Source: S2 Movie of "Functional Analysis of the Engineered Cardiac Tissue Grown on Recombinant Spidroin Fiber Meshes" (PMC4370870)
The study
The authors seed ventricular heart cells isolated from 1-3 day old Wistar rats on electrospun meshes of recombinant spider silk proteins (spidroins). They test cell attachment, cardiac marker staining, contractile activity and propagation of excitation on these substrates.

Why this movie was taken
It belongs to the functional check of the cultures by phase-contrast microscopy after 3-5 days. The cells are on a mesh of rS2/12-Linker-RGDS, a spidroin 2 analogue carrying an RGDS cell-adhesion motif on a linker. The mesh was electrospun onto a cover glass, with fibres laid in random directions. It is a single greyscale panel with no fluorescent marker; grey level does not report calcium or voltage. No external stimulation is described for this recording. The frames carry a 100 µm scale bar and a separate 100 pixel bar. There is no printed clock, and the frame interval is not stated.

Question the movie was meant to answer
Do the cells in this layer show contractile activity, and if so, where in the field, and how does its timing compare between different sites?

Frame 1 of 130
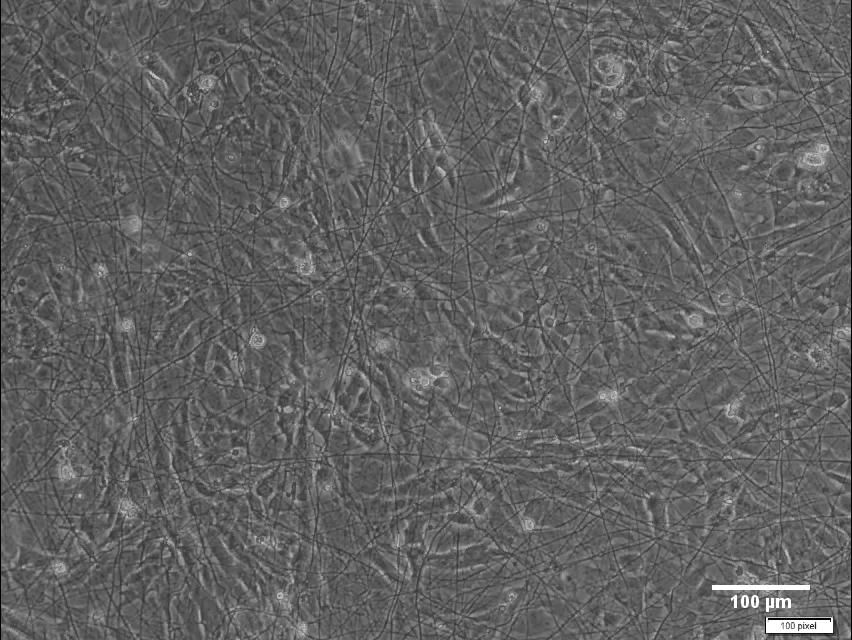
Ventricular cells from newborn rats have settled on a random mesh of spidroin fibres and grown into a nearly continuous layer. The fibres show as thin, dark, straight lines crossing the layer at all angles, and phase contrast outlines the cells. Many cells are elongated, and neighbours run together in local bundles, some lengthwise along fibres and others curving across them, so the mesh probably guides cell shape only in part. The RGDS motif is there to offer integrins a binding site, though this frame cannot show which receptors hold the cells.

Such isolates normally mix cardiomyocytes with fibroblasts, and shape alone does not separate them here. In cultured neonatal myocytes, spontaneous depolarisation lets calcium in, the sarcoplasmic reticulum releases more, and the sarcomeres shorten; gap junctions pass excitation to neighbours, so coupled cells beat almost together. Adhesions would transmit that pull to the fibres, which could also move non-contracting cells passively.

The layer appears well spread and attached, with scattered rounded, refractile cells on top that are probably loosely attached or dying. One still frame cannot tell rest from contraction. The coming frames will test whether cells shorten and relax repeatedly, and whether separate regions do so at the same moment.

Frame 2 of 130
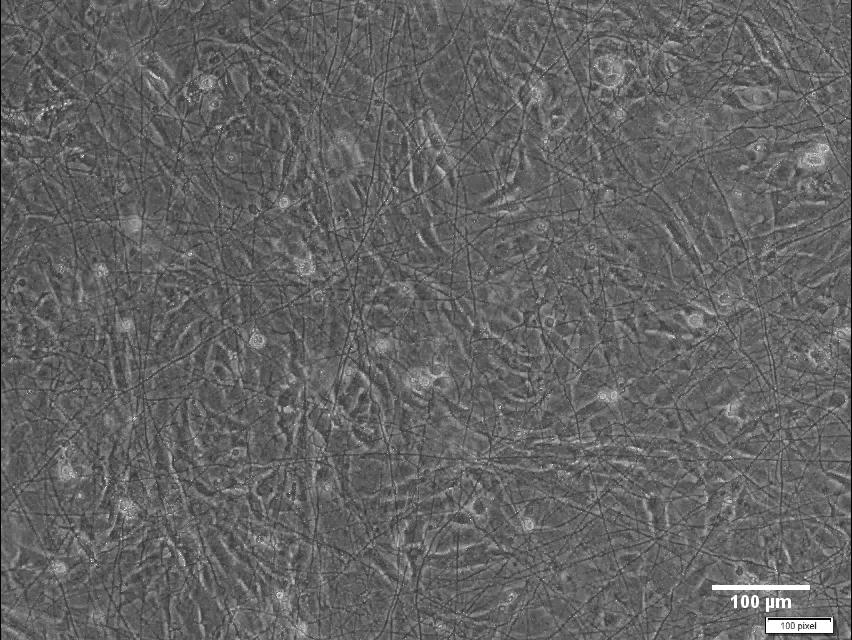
The layer shows no detectable contraction over this one-frame step. The rounded cells, the elongated cells and the fibre crossings all keep their positions, and no bundle shortens or drags the mesh. The fine speckle that appears here covers active-looking and flat areas alike without any cell being displaced, so it belongs to the recording's display and should not be read as sarcomere shortening or a change in cell state.

The cells could be between beats, holding steady within one, or not contracting at all. In neonatal rat cultures, relaxed intervals commonly separate brief twitches, so a still pair of frames is compatible with a beating layer, but with the frame interval unknown it cannot be used to judge rate. For now, this gives a provisional reference position; a contracting site should later pull its neighbours and attached fibres away from it and then let them return.

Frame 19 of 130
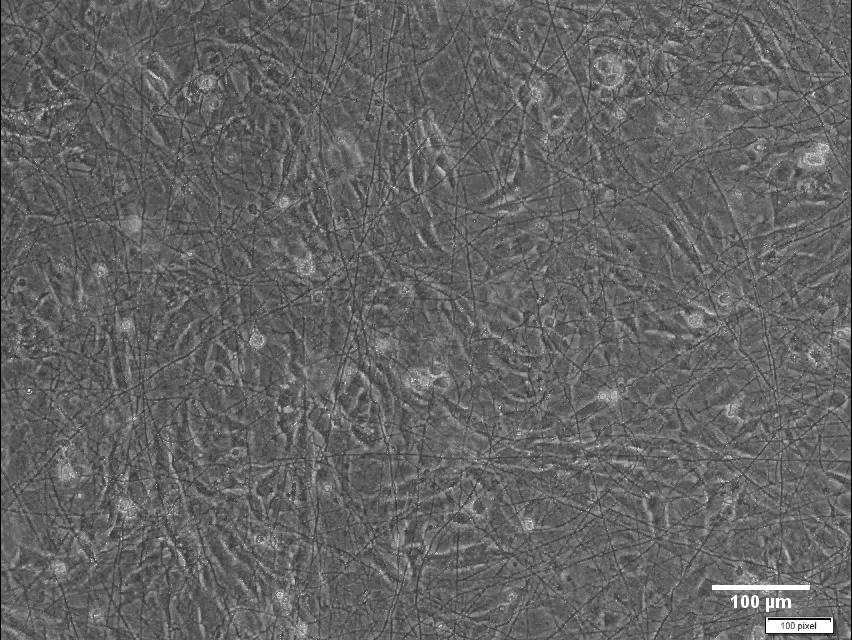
The layer as a whole stays at rest, but single cells already twitch within it. A cell among the elongated cells of the upper middle deforms from about frame 7, most strongly near frame 9, and is still again soon after frame 12. A second cell, in the middle of the layer above the curved cells, does the same more weakly around frames 10 to 15. Each event involves a patch only some 30 to 40 µm across and recovers, as expected if one myocyte briefly shortens and relaxes.

Neither event reaches its neighbours visibly. The long bundle below the middle, the rounded cells and the fibre crossings elsewhere keep their positions, so no large pull is acting on the mesh. Local calcium release from the sarcoplasmic reticulum could shorten one cell without a propagated action potential; a poorly coupled cell firing alone would look similar. The two sites act at different moments, which speaks against one shared beat. The quiet cells between them may be myocytes in a pause or non-contracting cells, and stillness does not prove that they are electrically quiet.

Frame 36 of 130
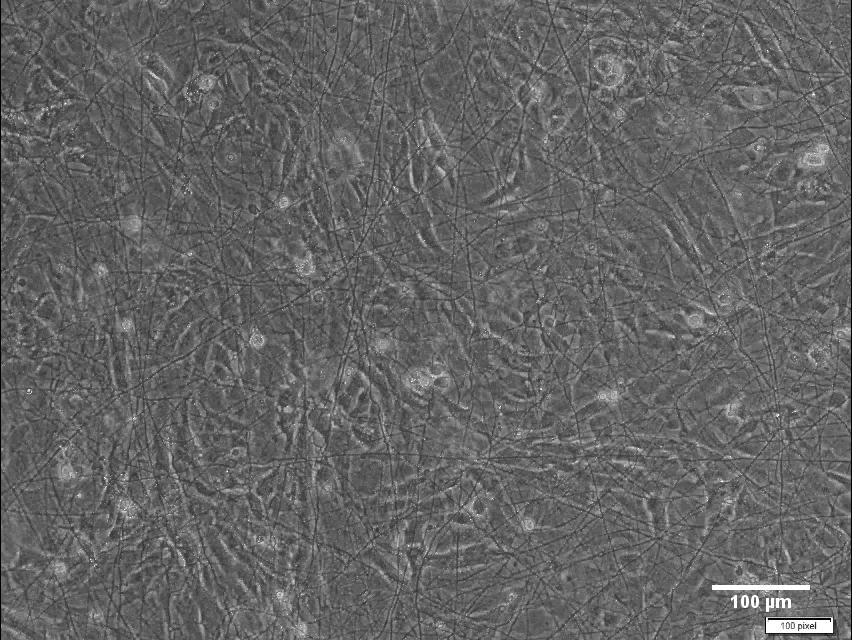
Single cells and small groups twitch one after another at scattered sites, and the long bundle below the middle of the layer is one of them. A pair of upright cells below the bundle deforms around frames 21 to 24, and a cell in the middle of the layer around 23 to 27. A short stretch of the bundle follows around 26 to 30, a few cells of the upper-margin group around 28 to 33, and cells beside the irregular refractile cell above the bundle's far end from about 32; these last are still active at frame 36.

In the bundle the active spot moves roughly 20 to 30 µm along its length toward the far end over four frames before it disappears. A contraction that creeps along a cell suggests a travelling calcium wave, in which release at one point of the sarcoplasmic reticulum triggers the next, although calcium is not reported here and a twitch dragging neighbouring material would also shift.

The staggered timing gives no sign of a shared beat. Fibre crossings away from these spots keep their places, so each pull is weak and short-ranged.

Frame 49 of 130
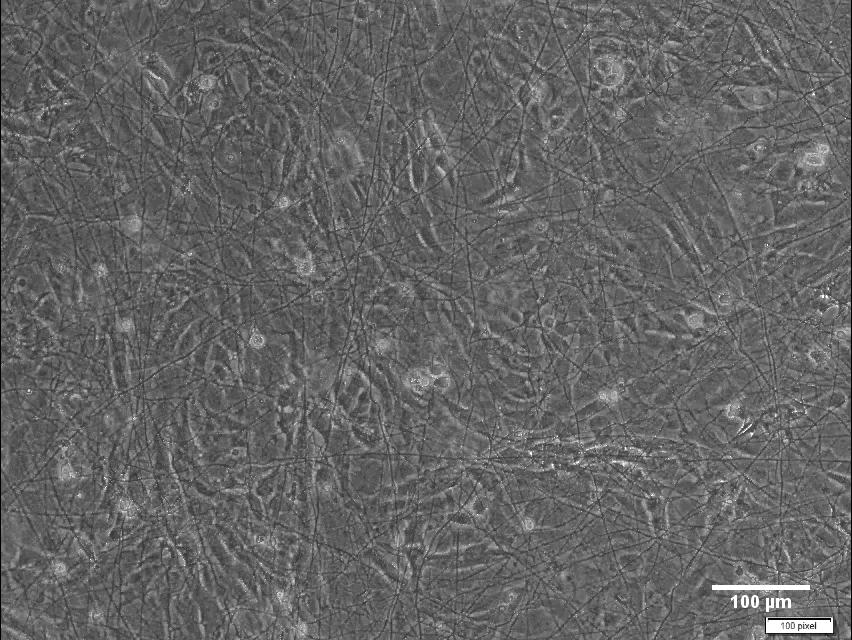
The long bundle twitches once more and then, at frame 49, shortens together with other groups. The first event runs from frame 41 to 47 and lies about 50 µm nearer the bundle's near end than the stretch active around frame 27, so different cells act. Tissue on either side is drawn toward this spot by about 0.6 and 1.1 µm and then returns, which is what a brief local contraction should do. Earlier, a weak flicker passes through the group near the opposite upper corner around frames 37 to 39.

Frame 49 is different. Most of the bundle moves, its near part by up to about 1.7 µm, and cells beside the irregular refractile cell, the fan-shaped cells below the far end and a group near the edge of the field move with it. A cell group responding along its whole length in one frame fits an action potential passed through gap junctions better than the small, slow events before it. Coinciding pacemakers remain possible. Most of the layer is still at rest, and fibres crossing the active groups are carried along with the cells.

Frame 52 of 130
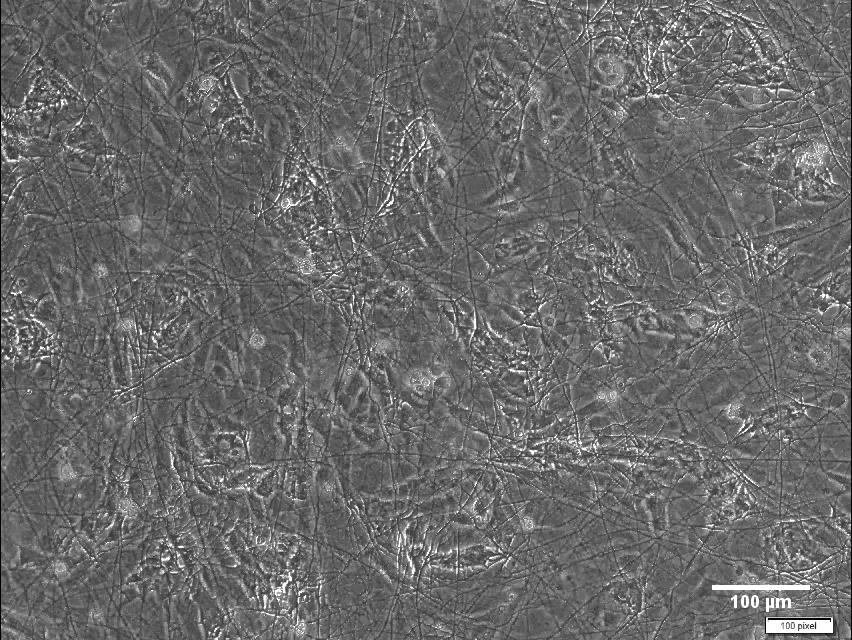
The layer now contracts at many sites in one overlapping beat, so frame 49 was its beginning rather than another isolated twitch of the bundle. The long bundle and cells toward the margin beyond its far end pass half of their response by about frame 50. The curved cells, the upper groups and both corners follow between 50 and 51, and the groups below and beyond the near end pass it last, around 51. Most groups are still strengthening at frame 52.

The cells pull the mesh with them: fibres crossing active groups shift by 2 to 3.5 µm, while rounded cells over flat patches hardly move. The contraction is therefore not isometric, even on a mesh supported by glass.

Excitation probably spreads through gap junctions, although coinciding pacemakers remain possible. The group at the opposite upper corner responds before nearer groups, which argues against a simple wave from the bundle. In other neonatal rat ventricular monolayers, conduction near 13 cm/s (PMC5644204) would cross this field in under 10 milliseconds, so the stagger may mean slow conduction here or different rates of visible shortening. Flat patches may be fibroblasts or weak myocytes.

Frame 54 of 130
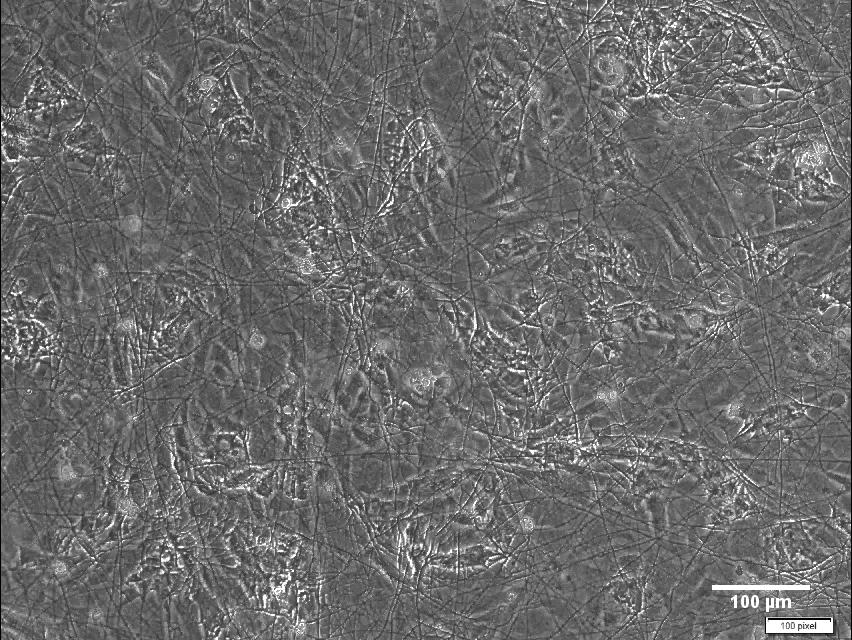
The layer reaches the peak of the shared beat around frame 54. The lower-margin group, the upper-margin group and the curved cells continue to tighten, whereas the long bundle and the group at the opposite upper corner have already levelled off. In myocytes, tension persists while calcium stays bound to troponin and falls as the sarcoplasmic reticulum takes calcium back up, so overlapping plateaus across separate groups fit near-synchronous excitation better than unrelated pacemakers, without proving coupling.

At this peak about four-tenths of the field is displaced by at least 1 µm and a tenth by more than 2 µm; the greatest pull, about 4.5 µm, is at the compact lower-margin group. The long bundle does not shorten evenly. Its tissue converges on one focus near the site of the frame 43 twitch and on another farther along, while the stretch between them is pulled apart. Stronger cells thus seem to stretch weaker neighbours in series.

Fibres and some rounded cells lying on contracting groups ride along by 1 to 2 µm, while those over flat patches barely move. The mesh is therefore compliant enough to follow the cells.

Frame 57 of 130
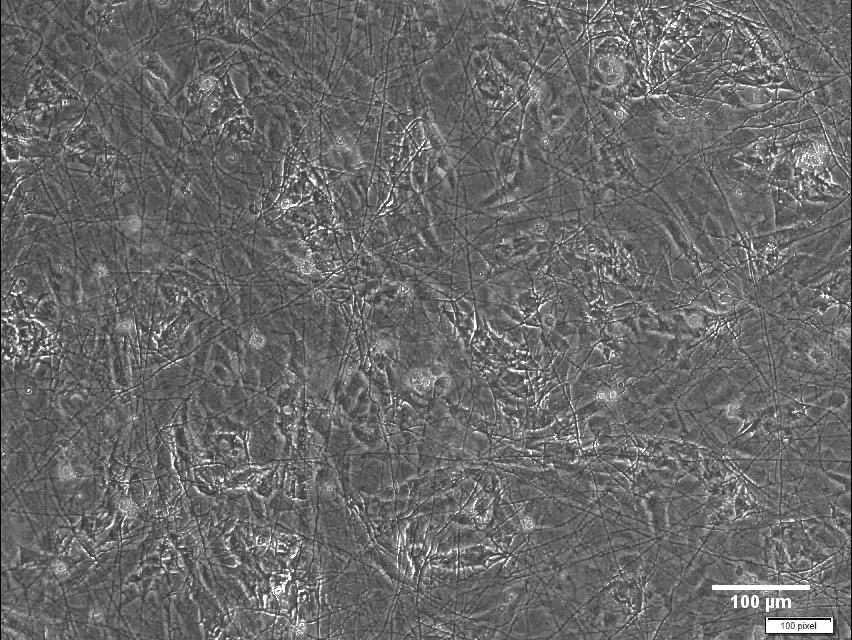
The shared beat has begun to relax, so the active groups are passing through a contraction and recovery cycle. By frame 57 the long bundle has lost roughly a third of its response near its near end, and the cells beside the irregular refractile cell above its far end, the fan-shaped cells, the group at the opposite upper corner and the parallel elongated cells on that side have lost about a third to two-fifths. The curved cells above the near end and the large upper-margin and compact lower-margin groups remain close to full contraction. Recovery is therefore uneven, and slower than the rise around frames 49 to 51.

In myocytes, slower relaxation is expected because calcium must be pumped back into the sarcoplasmic reticulum and expelled by sodium-calcium exchange before crossbridges detach. Sites probably differ in calcium removal or mechanical load. Overlapping recovery supports a common beat, although it does not prove coupling. Fibres crossing the early groups begin to slide back toward their resting places as the pull on them falls.

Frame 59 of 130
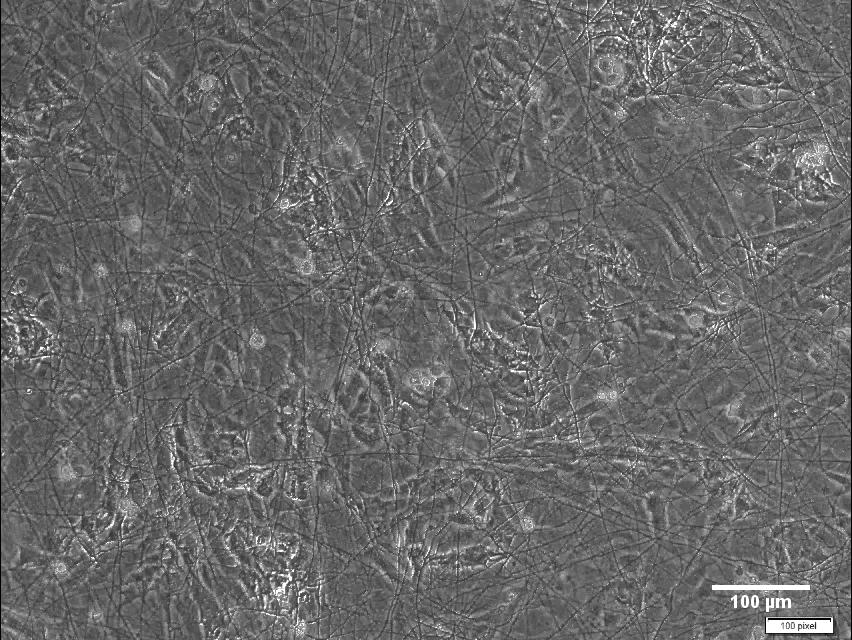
The layer relaxes further, and the decline now reaches more groups without finishing in them. The long bundle falls steadily through frame 58 to about a third of its peak response near its near end at frame 59. The group below that end halves, and the cells beside the irregular refractile cell and at the opposite upper corner are further along still. The curved cells above the near end only begin to give way, keeping about four-fifths, and the large upper-margin and compact lower-margin groups keep about nine-tenths.

The bundle was among the first to contract and is among the first to recover, so its early relaxation may partly reflect earlier activation as well as differences in calcium removal or load. The corner group recovers even earlier although it contracted later than the bundle, which points to differences in contraction duration between sites.

Widespread recovery within one beat supports shared excitation of these groups, probably through gap junctions, without proving it. The fibres recoil locally as their cells let go, and stay displaced by more than 3 µm where the margin groups still pull.

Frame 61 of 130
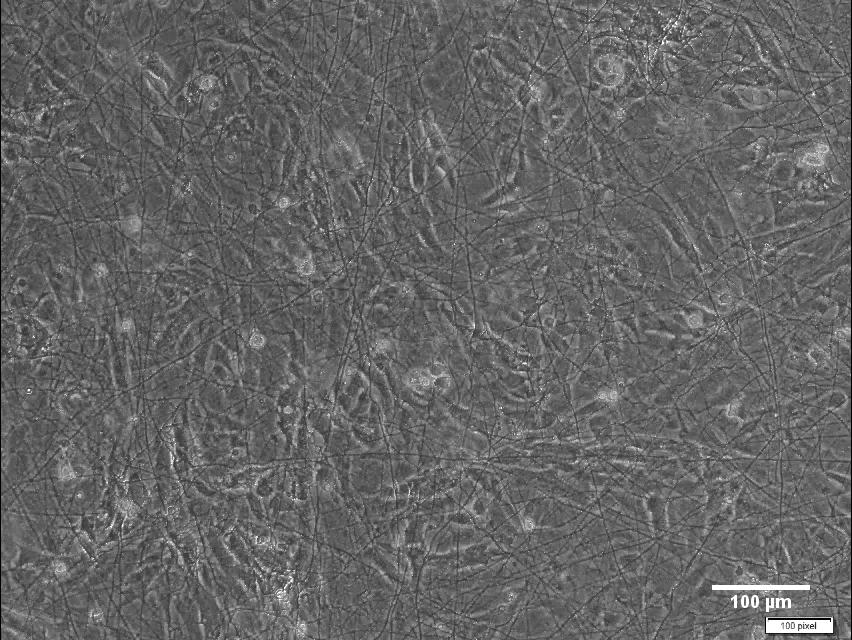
The layer relaxes steeply at frame 60 and more gradually at frame 61. Every active group takes its largest drop in that first step, including the upper- and lower-margin groups that were still almost fully tense. Because sites with different histories all drop together, part of this step may reflect time lost between recorded frames, so it should not be read as one synchronous release.

By frame 61 the near part of the long bundle and the group below that end are almost recovered. The curved cells keep about a third of their response, as do the upper- and lower-margin groups, and elongated cells beyond the near end keep about half. These relax late, perhaps because their calcium is removed more slowly, because they work against a different load, or because neighbours still stretch them.

The mesh recoils with the cells: fibres in the upper-margin group slide from about 3 µm back to 1.7 µm from rest. The rise took about three frames and the fall is already longer. Overlap across the field favours shared excitation, while the earlier local twitches show that not every event spreads visibly.

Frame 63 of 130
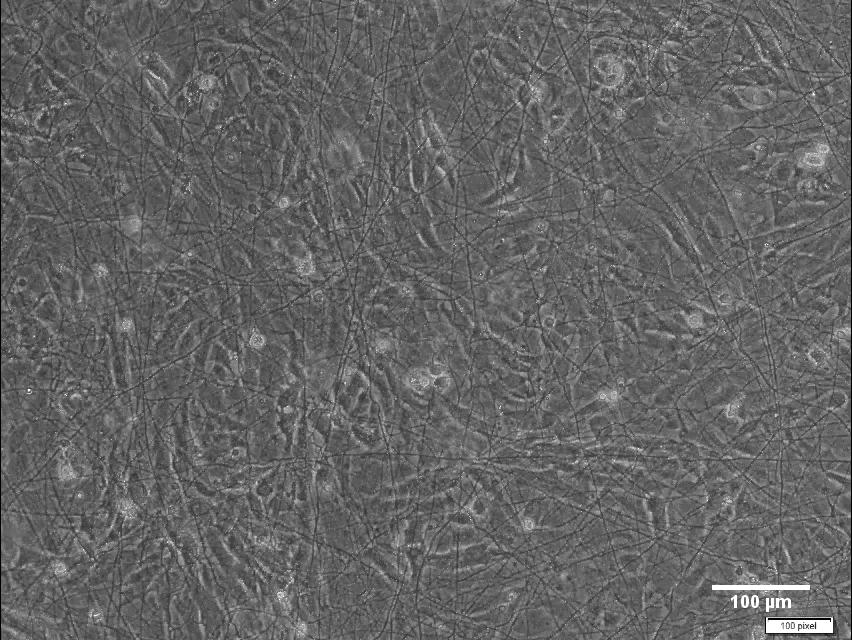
The last tense groups now relax, bringing almost the whole layer to rest. The large upper-margin group and the compact lower-margin group fall at frames 62 and 63 to about a tenth of their peak response, and the curved cells above the long bundle's near end finish in the same steps. The elongated cells beyond that end are slowest, still holding about a fifth. The near part of the bundle changes little, having already recovered, while its far part completes a slower decline.

The fading of the upper group argues against thick clusters simply looking contracted at rest, and favours slower relaxation there. Its myocytes may remove calcium more slowly, or may work under a different load.

Fibres in the last groups lie within about 0.7 µm of their resting positions by frame 63, after displacements of 3.5 to 4.5 µm, so the mesh springs back with the cells and takes no visible lasting set. Sites thus share one beat but finish it at different times, which is compatible with coupled excitation and locally varied relaxation.

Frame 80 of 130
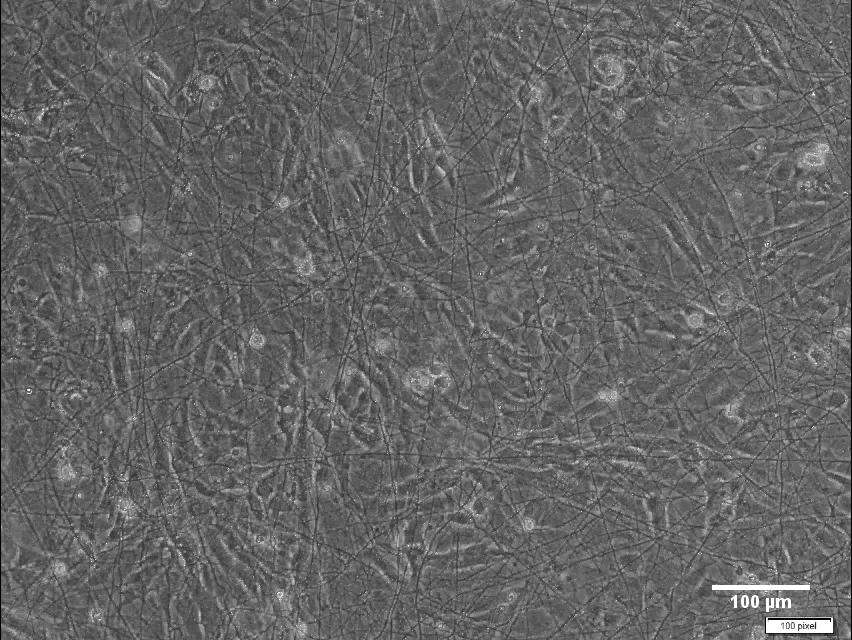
The layer finishes relaxing by about frame 65, and then scattered cells twitch one after another without a shared beat. A few cells of the upper-margin group act around frames 70 to 72. The long bundle follows around 72 to 76, in the same stretch as near frame 27. A cell in the upper middle and a pair of upright cells below the bundle act around 74 to 78, both at sites that twitched earlier. From about frame 77 the curved cells above the near end, the far part of the bundle and a cell near the opposite upper corner join in, and these three are still active at frame 80.

The events last a few frames and cover tens of micrometres. In the corner cell the deformation creeps along by only a few micrometres per frame, far slower than the shared beat spread from group to group. That favours travelling calcium release inside single cells over conducted action potentials, though calcium is not reported here. In rat trabeculae treated with isoproterenol and caffeine, smaller calcium waves likewise appeared out of step in neighbouring cells between stimulated transients (PMC6062622). Weakly coupled pacemaker cells remain an alternative.

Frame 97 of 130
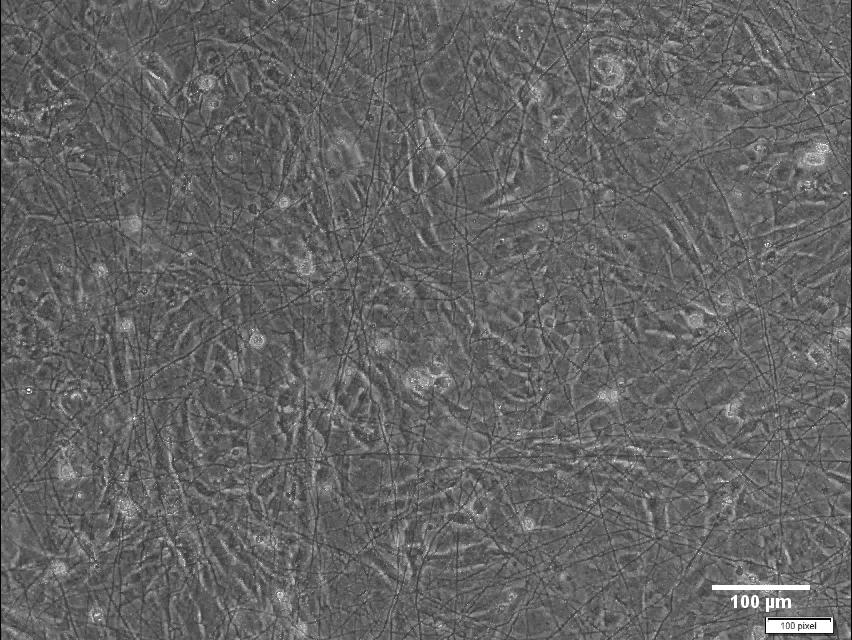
The long bundle gives its strongest twitch of its own while the layer's other groups stay out of a shared beat. It begins at frame 85 at the spot that acted near frame 43, and by frame 89 cells about 45 µm closer to the near end join in, so the active stretch roughly doubles. Tissue on the two sides is drawn together by about 1.0 and 1.3 µm, then returns, and the bundle is at rest by frame 94. This inward pull and release makes a real contraction likely.

Other cells also act separately. The curved cells, the bundle's far part and the corner cell finish their twitches by about frame 83. A cell in the middle of the layer twitches twice, around 81 to 86 and 88 to 93, and a few upper-margin cells around 94 to 96.

The bundle's twitches come from at least two spots: one near frames 28 and 74, the other near 44 and 88. They should not be joined into one regular rhythm, and neither interval repeats often enough to establish a pacemaker. Slow recruitment of the neighbour could be a calcium wave passing on, or mechanical or weak electrical coupling.

